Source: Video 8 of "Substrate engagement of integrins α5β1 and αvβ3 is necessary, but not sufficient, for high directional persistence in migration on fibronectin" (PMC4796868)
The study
The authors plate fibroblasts on glass or plastic coated with fibronectin or vitronectin, film adhesion and migration, and test the roles of integrins α5β1 and αvβ3, using among other tools small-molecule inhibitors, some dissolved in DMSO.

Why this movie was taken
It is a test of the solvent DMSO itself. REF52 rat embryonic fibroblasts stably expressing paxillin-YFP, an adhesion protein marker, sit on glass coated with 10 µg/ml fibronectin. TIRF imaging shows fluorescence close to the glass; the grey scale appears inverted, so dark means more paxillin. Top row: 1% DMSO; bottom row: 0.1% DMSO; one cell each. Left: whole cell; right: enlarged region of the same cell (the caption says the zooms are on the left, but in the frames they are on the right). DMSO is added at 0 min; the printed clock runs from -9 to 50 min over 60 frames, about 1 min apart. Filming began about 4 h after seeding. Scale bars 10 µm.

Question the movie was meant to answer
Does adding DMSO change the paxillin-marked adhesions or the shape of the cell edge, and does this depend on concentration?

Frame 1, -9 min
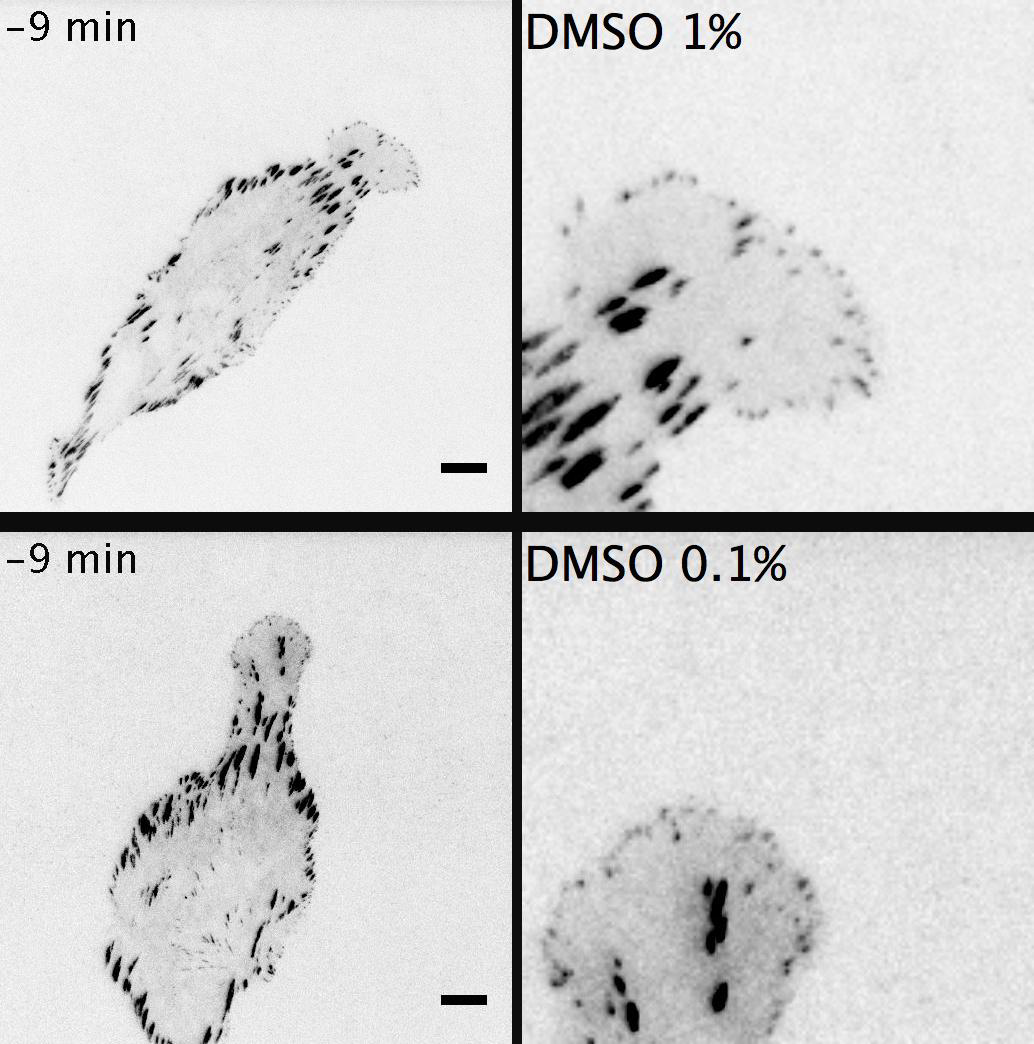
These REF52 fibroblasts grip fibronectin through integrins, whose cytoplasmic tails recruit talin, vinculin, paxillin and other proteins that couple them to actin. Paxillin-YFP therefore reports where these adhesions assemble at the basal membrane. In migrating fibroblasts generally, actin polymerization pushes a thin lamellipodium forward and small nascent adhesions form beneath it; most turn over within minutes, while those that come under actomyosin tension enlarge and elongate along the stress fibres. DMSO, the solvent for the inhibitors, could disturb this cycle through membrane, osmotic or cytoskeletal effects, so the experiment asks whether 1% or 0.1% does so by itself.

Nine minutes before addition, both cells are polarized and well attached. Each extends a rounded, fan-like protrusion rimmed with paxillin dots, probably nascent adhesions under a lamellipodium. Behind the rim, large paxillin plaques lie along the cell's long axis, as expected of mature focal adhesions pulled by stress fibres; in the 0.1% cell, a row of them already reaches into the fan. Strong adhesions also line the flanks of both cells and the narrow tail of the 1% cell. A single frame cannot show whether the fans are advancing, so the remaining pre-addition minutes must supply that baseline.

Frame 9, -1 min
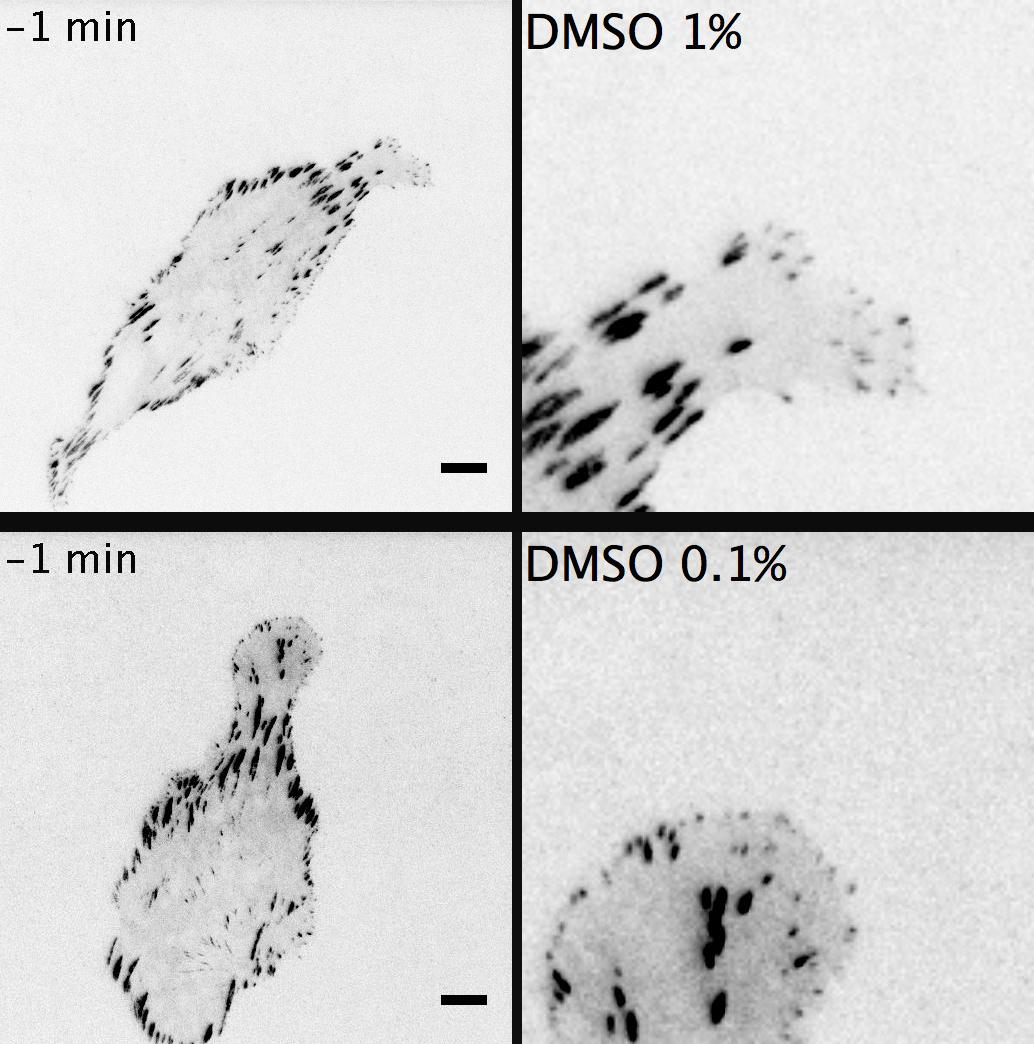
Both fibroblasts are remodelling their leading protrusions before any DMSO arrives. The 0.1% cell pushes one side of its fan outward by about -5 min as a smooth bulge with few paxillin dots, and dots then appear along the new margin. This order fits actin-driven protrusion followed by nascent adhesion assembly. Several older rim dots grow into short plaques, probably as actomyosin loads them and recruits more paxillin.

The 1% cell redirects its protrusion. One side lobe withdraws by about -6 min and its rim dots disappear, while the tip creeps forward past dots that stay behind it. An isolated dot within the fan matures into a plaque. By -1 min the opposite flank has pulled into a concave edge between adhesions, probably under contractile tension. The large plaques behind both fans mostly hold their places.

So retraction, edge reshaping and adhesion turnover already belong to the baseline, and the 1% cell's fan is narrowing without solvent. Similar changes after 0 min will not by themselves implicate DMSO.

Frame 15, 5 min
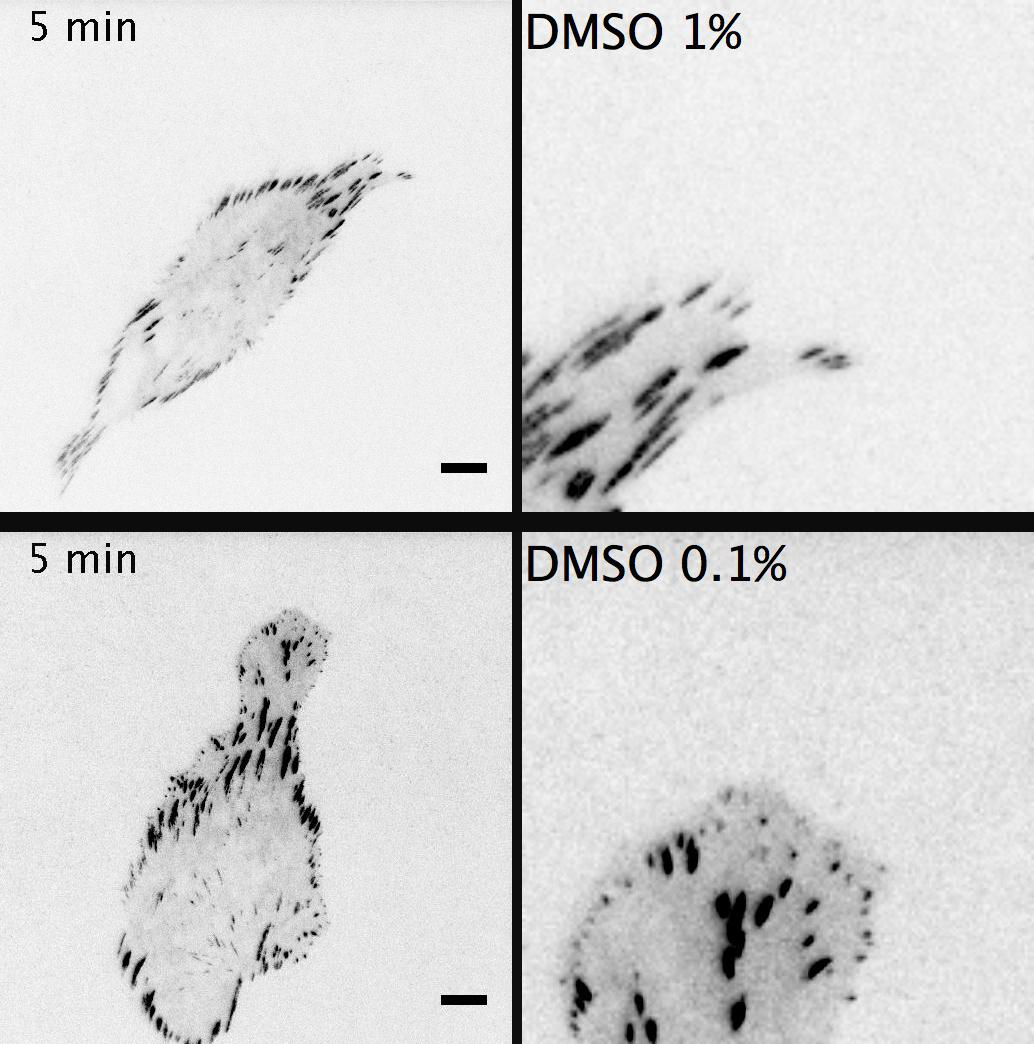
The 1% fibroblast abruptly stops protruding and draws in around its whole perimeter: its footprint, steady within about 1% before addition, shrinks by roughly 20% by 5 min. From 0 to 2 min the small rim adhesions disappear and the fan collapses into concave edges strung between a few surviving tip adhesions. The tail retracts about 4 µm and the flanks lose many small adhesions. Large adhesions mostly survive but lose paxillin: signal in adhesions falls about 40% across the cell by 4 min, then starts to rise. Many plaques thin and align with the cell axis, while one isolated plaque in the former fan nearly doubles in length and slides inward.

Survival of the large adhesions argues against general integrin detachment. In other fibroblasts, cytochalasin D removes small paxillin adhesions within about 2 min and spares mature ones [PMC2535565], so a stop in actin-driven protrusion probably explains the early loss; the dimming of mature ones needs a further cause. One percent DMSO adds roughly 140 mOsm, and water leaves faster than DMSO enters, so transient osmotic shrinkage is a plausible trigger; raised contractility could contribute.

The 0.1% fibroblast keeps its small adhesions, pushes its fan tip outward from about 2 min and adds dotted edge at the neck and a rear side lobe. Its large-adhesion area dips only about 5%, while the stage shifts. The response therefore looks concentration-dependent, though with one cell each.

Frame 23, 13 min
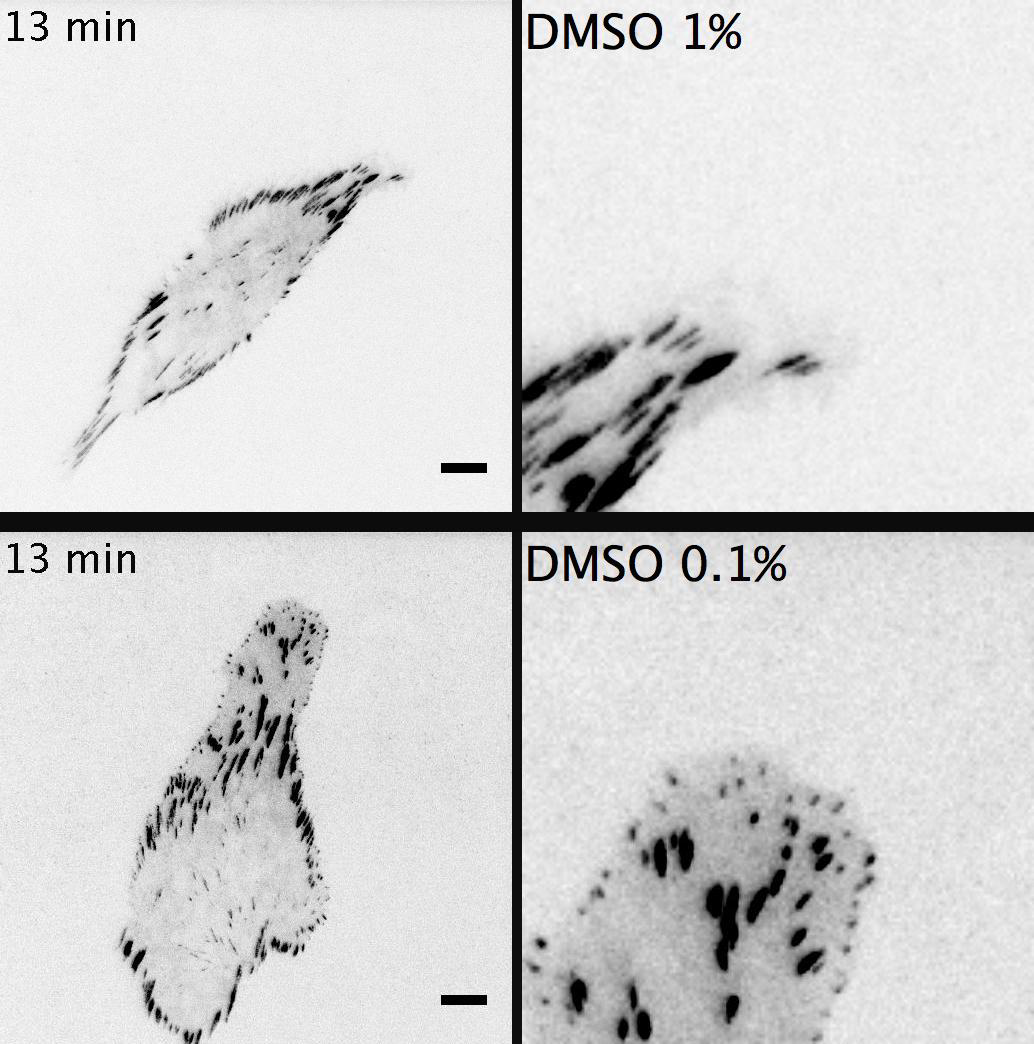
The 1% fibroblast has passed from rapid collapse into slower contraction, yet its surviving adhesions are already refilling. Paxillin signal in adhesions climbs from 5 to about 9–10 min, regaining roughly half of what was lost, then levels off. The gain is in large adhesions; small flank adhesions continue to disappear. The tip adhesion slides about 2 µm inward and the tail end about 5 µm, mostly by 9 min, so these adhesions probably slip under stress-fibre tension while still recruiting paxillin.

A faint paxillin haze flickers beyond the tip adhesion at 7–9 min, then spreads there and along the concave edge at 12–13 min, without new dots. This probably marks a thin lamellipodium restarting. In suspended cells, water and DMSO exchange is over within a few minutes [PMC6952789]. That pace fits the paxillin rebound; slower contraction and later protrusion suggest an additional cytoskeletal step.

The 0.1% fibroblast keeps its normal cycle. Its fan tip advances by 1–2 µm and the concave neck fills out with a dotted margin, while older plaques hold their places and dots behind the rim enlarge. A rear side lobe draws in, leaving thicker plaques, so protrusion and local retraction continue together, as in the baseline.

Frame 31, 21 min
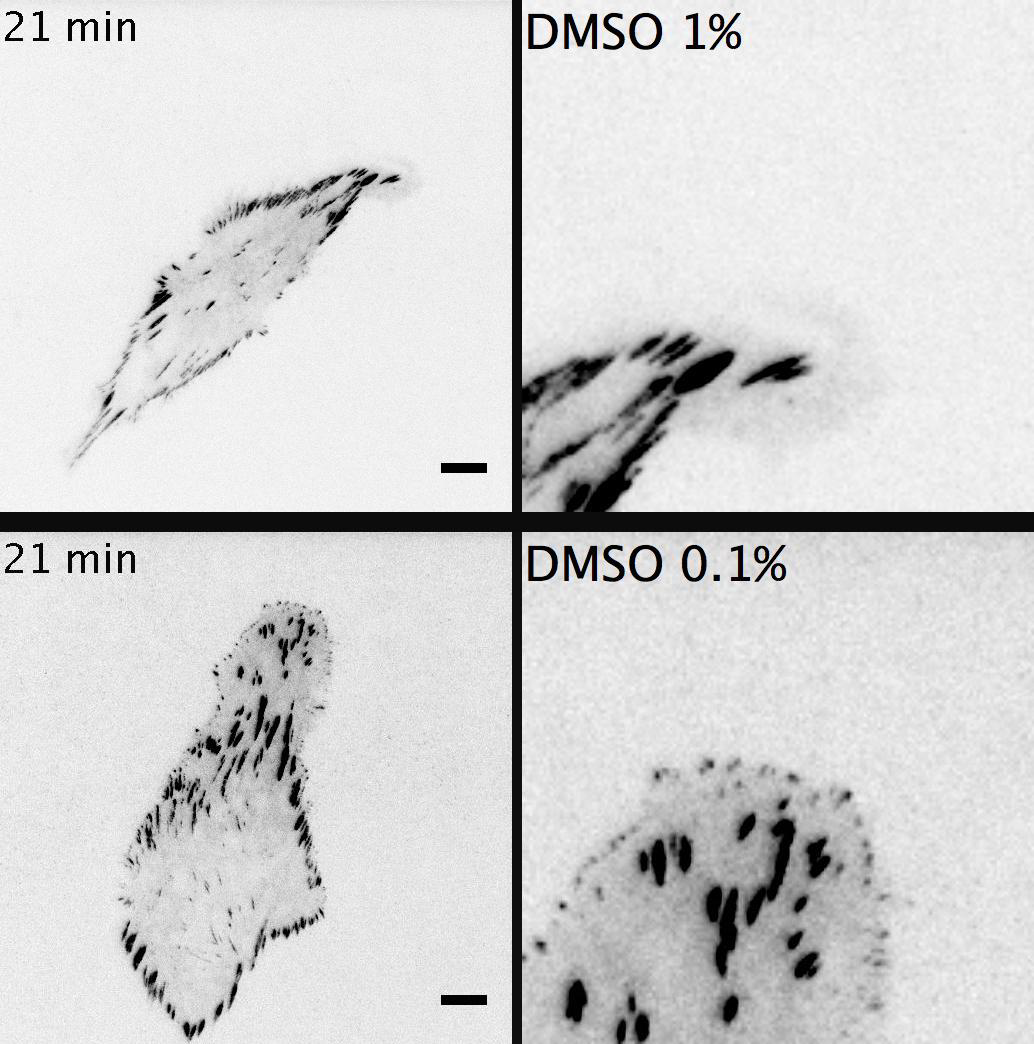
The 1% fibroblast is now protruding again with DMSO still present, which strengthens the recovery suggested earlier. The paxillin haze beyond its tip persists and, mainly from 18 to 21 min, widens into a rounded skirt reaching about 5 µm past the tip adhesion, as expected of a thin lamellipodium. Apart from one faint dot beside the tip adhesion at 20–21 min it contains no dots, so adhesion assembly probably lags behind protrusion. The tip adhesion consolidates from split streaks into one thicker plaque while slipping about 1 µm inward, and some plaques behind it thin. Small protrusions with short adhesions also appear along both flanks, so recovery is not confined to the old front. Osmotic equilibration alone should have finished well before this, so cytoskeletal adaptation probably sets the pace.

The 0.1% fibroblast's fan tip stalls while its sides widen and acquire paxillin dots. Neighbouring dots behind the rim build into a long plaque, probably under actomyosin load. Its rear edges straighten between strong adhesions, so protrusion, maturation and rear contraction remain coupled.

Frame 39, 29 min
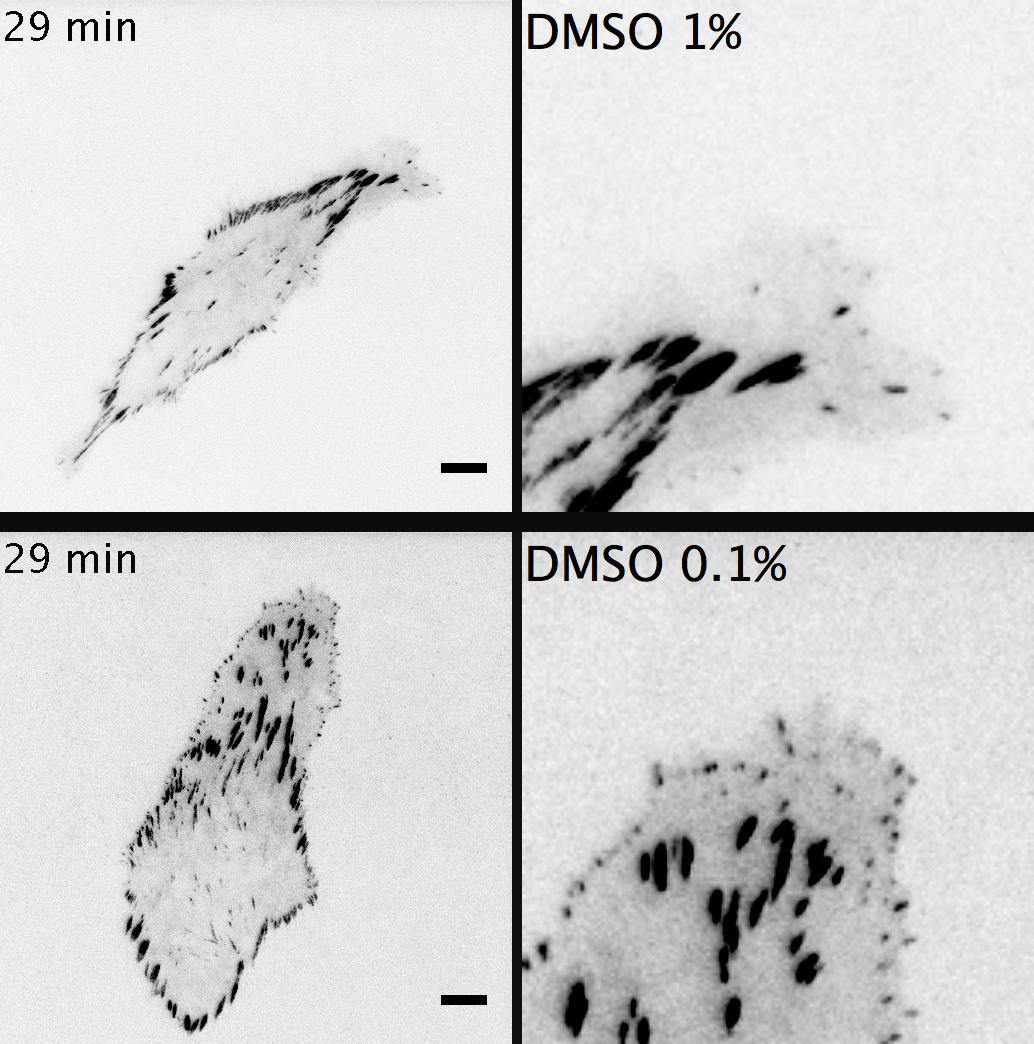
The 1% fibroblast has restored the link between protrusion and adhesion assembly while still in DMSO. Its lamellipodium advances roughly 4 µm, reaching about 9 µm beyond the old tip adhesion, and fills part of the concave side edge. Lasting paxillin dots appear inside it from 23 min and then farther out as the margin advances. Some stay put and become short streaks by 28–29 min, so nascent adhesions are probably engaging actin flow and beginning to carry load. Integrins can therefore still bind fibronectin and recruit paxillin, which argues against a lasting block by DMSO. The old tip adhesion thickens and nearly stops slipping, while a faint skirt also spreads at the tail. Recovery this widespread and this late again points to slow cytoskeletal adaptation rather than to osmotic equilibration alone.

The 0.1% fibroblast renews its stalled advance. One corner of its fan pushes out from about 24 min, then the neighbouring tip bulges past the older rim dots and gains new ones. The neck broadens and straightens as the rear draws in slightly, so the baseline cycle continues.

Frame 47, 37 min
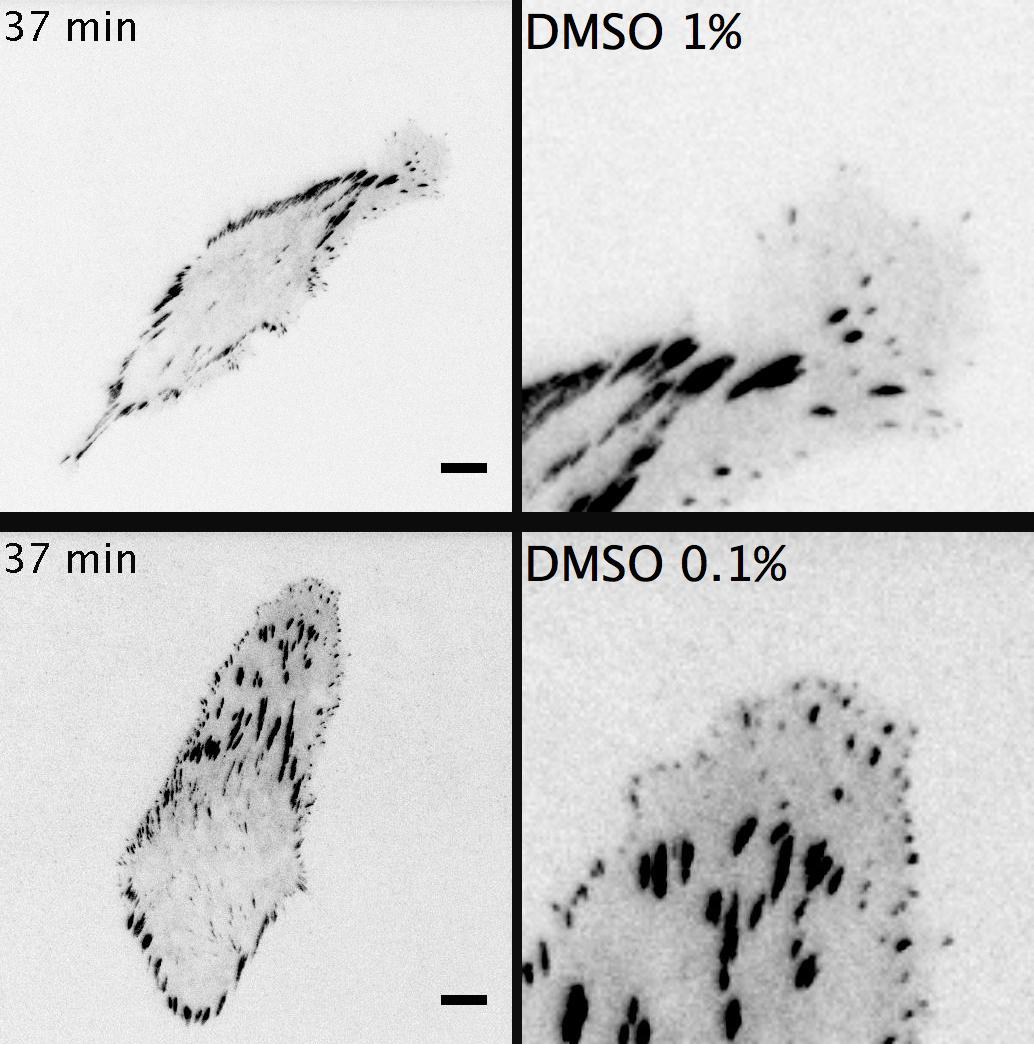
The 1% fibroblast is rebuilding a fan-like front with maturing adhesions while DMSO remains. Its lamellipodium swings to one side and advances about 4–5 µm there, while the forward margin gains less. Dots assembled near the old tip grow into short plaques almost in place, so they are probably holding fibronectin under rising actomyosin load. The newest lobe spreads with only sparse, faint dots from about 33 min, and brighter ones reach its outer margin by 36–37 min, again showing adhesion assembly lagging behind protrusion. Dots also appear beneath the refilled concave edge, and small adhesions cluster on little lobes along one flank. The old tip adhesion stays put, but several plaques behind it thin, perhaps as the new adhesions take over some of their load. The tail's faint skirt does not last, so sustained growth is concentrated at the front and flank.

The 0.1% fibroblast advances its fan tip by about 1.5 µm, adds rim dots, then enlarges several into short plaques. Its rear margin draws in slightly, continuing the baseline cycle. Both cells now couple protrusion to adhesion maturation, so the 1% response looks largely transient, though its original shape has not returned.

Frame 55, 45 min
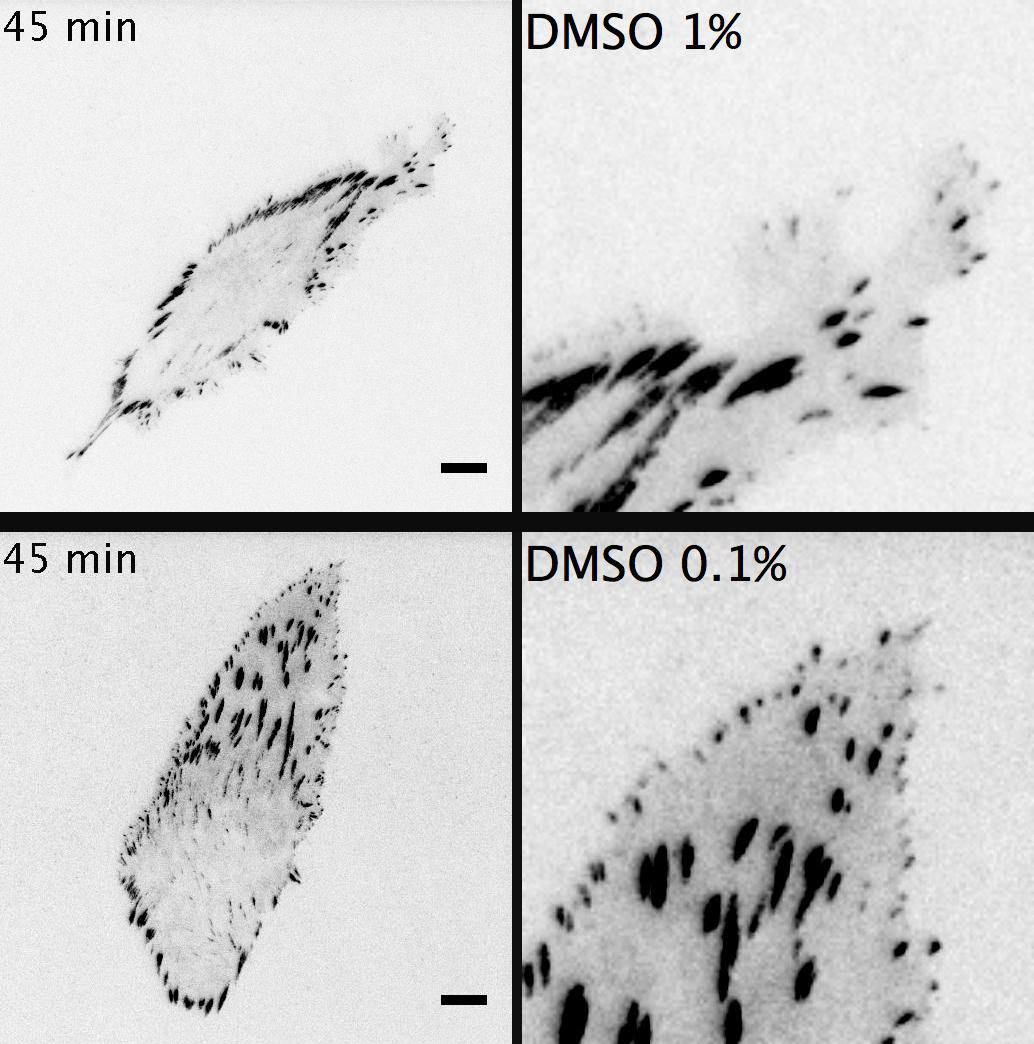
The 1% fibroblast is splitting its rebuilt fan into two lobes. From about 38 to 42 min the margin between them withdraws several micrometres into a deep cleft, while the outer lobe narrows and extends about 4 µm. Paxillin dots gather near the outer lobe's tip, and several become short streaks, so new adhesions are probably stabilising it. The other lobe stays faint with few dots. Local loss of actin-driven protrusion, with contraction between anchored regions, would explain the cleft. Elsewhere, one fan corner draws in and a nearby adhesion fades, a flank dot grows into a plaque, and small adhesions spread along both flanks. Such selective remodelling resembles baseline lobe withdrawal more than another global collapse, although a residual solvent effect cannot be excluded.

The 0.1% fibroblast sharpens its rounded fan into a point. Its tip starts pushing by about 39 min and gains roughly 2 µm, then one corner advances roughly 3 µm by 45 min, with dots following; the adjacent shoulder straightens as its rim dots strengthen, while plaques behind hold their places.

